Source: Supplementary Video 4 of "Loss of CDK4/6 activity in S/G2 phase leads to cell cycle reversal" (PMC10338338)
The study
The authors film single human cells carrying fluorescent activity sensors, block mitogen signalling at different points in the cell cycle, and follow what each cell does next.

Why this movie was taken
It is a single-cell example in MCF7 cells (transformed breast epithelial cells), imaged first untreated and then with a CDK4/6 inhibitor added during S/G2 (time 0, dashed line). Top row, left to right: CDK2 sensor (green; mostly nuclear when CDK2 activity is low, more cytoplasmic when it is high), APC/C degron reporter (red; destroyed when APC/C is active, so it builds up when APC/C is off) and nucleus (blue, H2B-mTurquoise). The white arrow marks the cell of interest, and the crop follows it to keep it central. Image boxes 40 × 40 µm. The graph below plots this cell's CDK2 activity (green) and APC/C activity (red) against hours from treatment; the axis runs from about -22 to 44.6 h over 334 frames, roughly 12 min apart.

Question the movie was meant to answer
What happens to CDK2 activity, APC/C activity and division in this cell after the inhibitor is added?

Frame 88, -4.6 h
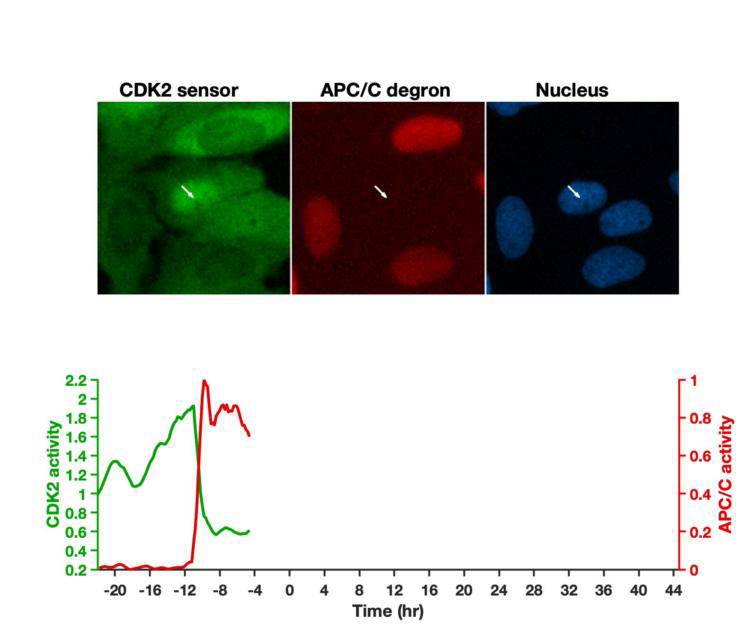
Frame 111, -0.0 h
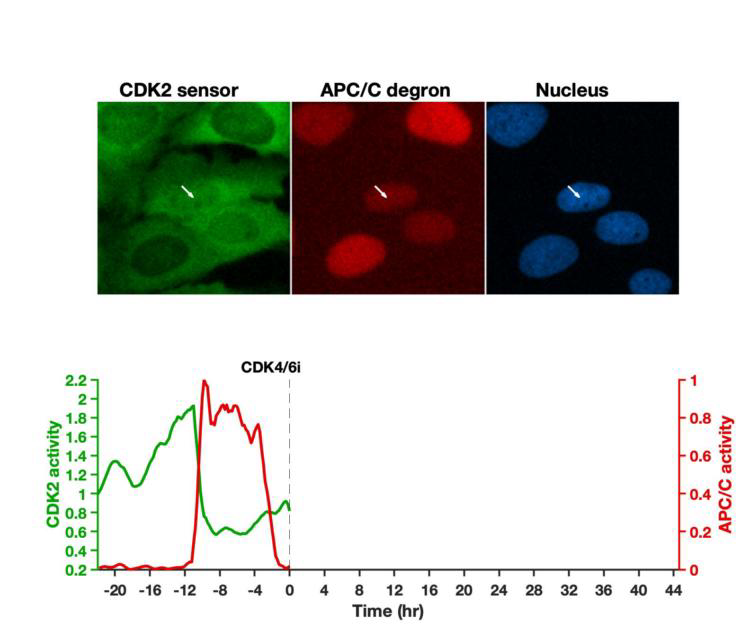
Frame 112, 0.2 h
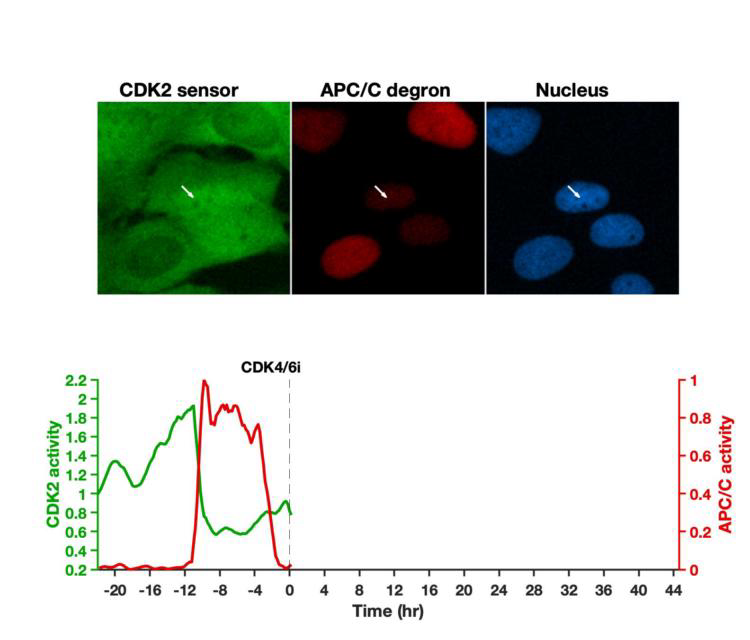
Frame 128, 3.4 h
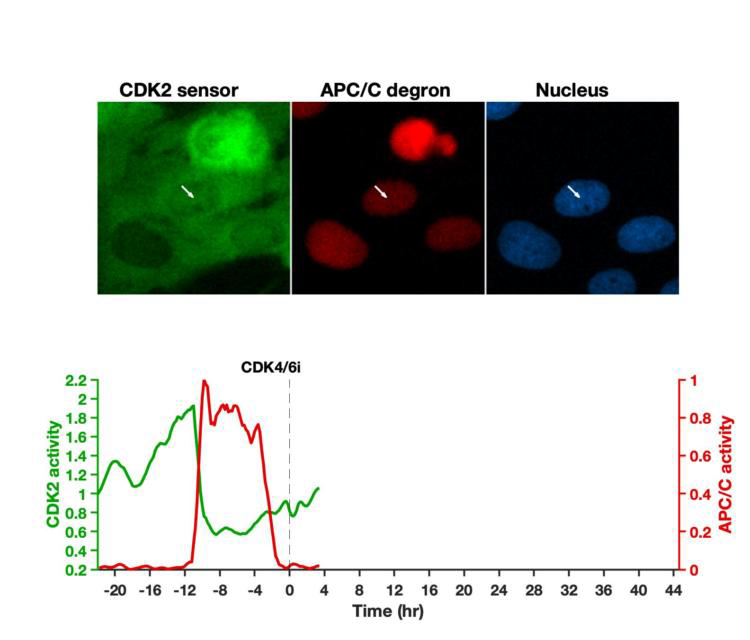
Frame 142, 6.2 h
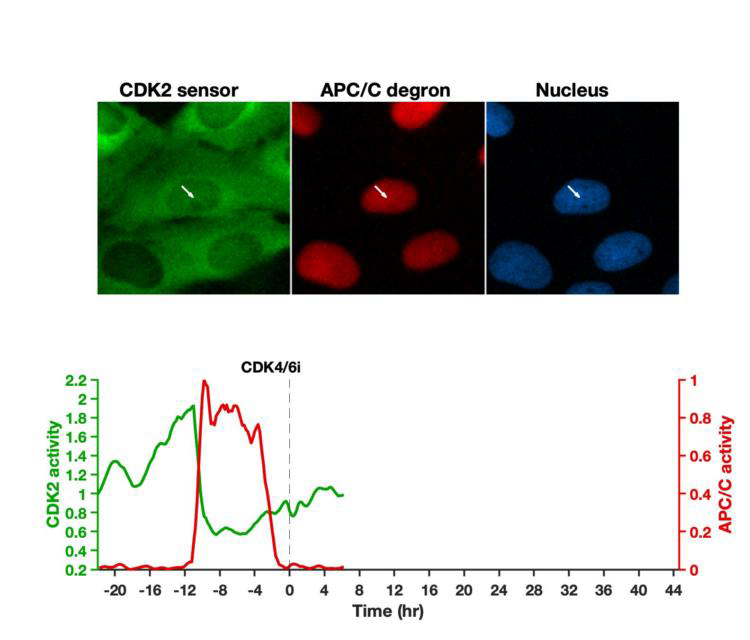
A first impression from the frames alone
A neighbour keeps APC/C off for about 30 h, mostly in drug, and still divides. A nucleus with strong degron and very weak H2B is present from about -6.8 h and seems to stay next to the marked cell. Its reporter remains bright until it rounds up at 22.8 h and loses all reporter by 23.6 h. If this is one cell, its APC/C was off for at least 29 h, 22.8 h of that under CDK4/6 inhibition. The marked cell reversed after about 17 h with APC/C off. Its nucleus excludes the sensor only moderately for much of this time, so it held intermediate CDK2 without decaying or entering mitosis promptly. Inference: exit is not a fixed clock running from drug addition or APC/C inactivation. Some cells may sustain a self-supporting CDK2 state without CDK4/6, perhaps because they had more cyclin A when drug arrived. The earlier 'race against decay' idea would then need a cell-specific decay rate or threshold.

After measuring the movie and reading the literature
Slow neighbour still divides after 23 drug hours
One unmarked neighbour (1 of 1 such cell) stayed between the start of DNA copying and division for about 37 hours, the last 23 in a CDK4/6 blocker, and then entered division; the paper already measures and explains this kind of cell-to-cell spread, although this cell is at its slow extreme.

Untested first: the movie shows neither cyclin A2, DNA content nor damage in this cell, and mitosis ended the watch, so the proposed self-supporting CDK2 state cannot be tested here.

What is seen concerns one cell. The neighbour lacks the blue H2B label but carries the CDK2 sensor and the degron, and was detected in every frame from 41 to 228, often at the top crop edge. Another unlabelled nucleus appears at the right edge at frames 142-148, well separated. The neighbour's degron is rising from near background at -15 to -14 h, not -6.8 h. It rounds up at 22.8 h and has lost its degron by 23.6 h, and at least one small unlabelled nucleus follows. APC/C was therefore off for about 37 h, 22.8 h of it in drug. Mitotic entry is clear; the final separation is partly outside the crop.

Its CDK2 ratio dipped to 0.85 just after drug, recovered, and held at 1.6-1.7 from about 10 h until mitosis; the marked cell peaked at 16 h and fell. The marked cell's sister, with APC/C inactivated at the same time, divided at 20.4 h. In this one pair, time in drug and time since APC/C inactivation did not fix fate. Of four in-crop cells followed to a fate in drug, three entered mitosis and one exited.

That reading is the paper's own. Its MCF7 clocks are broad: mitosis median 19.3 h, exit median 23.8 h with a tail to nearly 50 h. Its MCF7 traces show late divisions beside exits, cyclin A2 at drug addition predicts fate in U2OS, and the authors concede that some MCF7 cells are refractory. Mitosis at 22.8 h in drug precedes the median exit, so no special state is needed. No fixed clock was claimed.

What is left is an extreme example: 37 h lies at or just past the end of the plotted MCF7 mitosis curve in drug, with 14-15 h of it before drug. Brief rounding at 1.4-3.6 h with a lobed nucleus did not look like mitosis, though my numeric test for that is weak. Degron saturation from 12 h hides small late dips. Because H2B was used for tracking, this cell was probably not counted. No similar neighbour was found in three other movies (0 of 3). Ext. Data Fig. 3 and several other figures were not opened.

Verdict: observation confirmed and extended; the argument against a fixed clock is sound but published; the self-supporting state is unproven.

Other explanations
Rivals 1, 3, 4 and 5 compete with the main account; 2 can act within it.
1. Self-sustaining CDK2 without CDK4/6. For: plateau 1.6-1.7 for over 10 h in drug; about 20% of MCF7 cells do not exit under CDK1i+CDK4/6i, with some traces high to 30 h. Against: dip after drug; mitosis ended the test before the median exit time. Deciding test (same cell with mitosis blocked, cyclin A2 imaged) cannot be run here. About 0.1.
2. Stressed, damaged or polyploid cell in G2 delay. For: 14-15 h of the delay preceded drug; large nucleus (about 2,800 px against 1,600, inflated by saturation); transient rounding. Against: no marker. About 0.3 as a contributor.
3. Two cells stitched together. For: edge contact, jumps, brightening, a second H2B-negative nucleus at the right edge. Against: detection in every frame and separation of at least 45 px where listed. About 0.07.
4. Unseen APC/C flicker. For: small reversible degron dips; late saturation. Against: reactivation in the marked cell cleared the degron within about 4 h. About 0.04.
5. Little drug effect in this cell. For: authors say some MCF7 cells are refractory. Against: same dish as a responding cell. About 0.05.

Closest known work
Nearest: PMC10338338 (source, opened). Same: MCF7, CDK4/6i, same sensors; late divisions plotted, fate explained by cyclin A2 and two variable clocks. Different: no single 37 h S/G2 cell is described. What is left as new: one extreme example only. PMC9546874 (opened, passages): Rb phosphorylation resists brief (15 min) CDK4/6 inhibition in cells with high CDK2, read as CDK2-Rb feedback; same idea as the reader's self-supporting state, but not day-long traces. PMC12747521 and PMC11601343 (search openings only): CDK4/6i-resistant breast cancer; different question.

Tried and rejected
Rounding at 1.4-3.6 h as an aborted or hidden mitosis: rejected mainly on the images (degron stays inside a lobed nucleus); the numeric dispersal test is weak, since it rises only to 0.14-0.22 in the neighbour's own mitosis. Identity swap at 117-121 and 143-147: no evidence, though a second H2B-negative nucleus sits at the right edge at 142-148. First CDK2 ratio with a fixed threshold fell below 1 before drug because the mask took in cytoplasm; half-maximum masks replaced it and follow the marked cell's plotted shape, but the dip at 0-4 h remains. Sister track before about -2 h followed the wrong nucleus and was discarded.

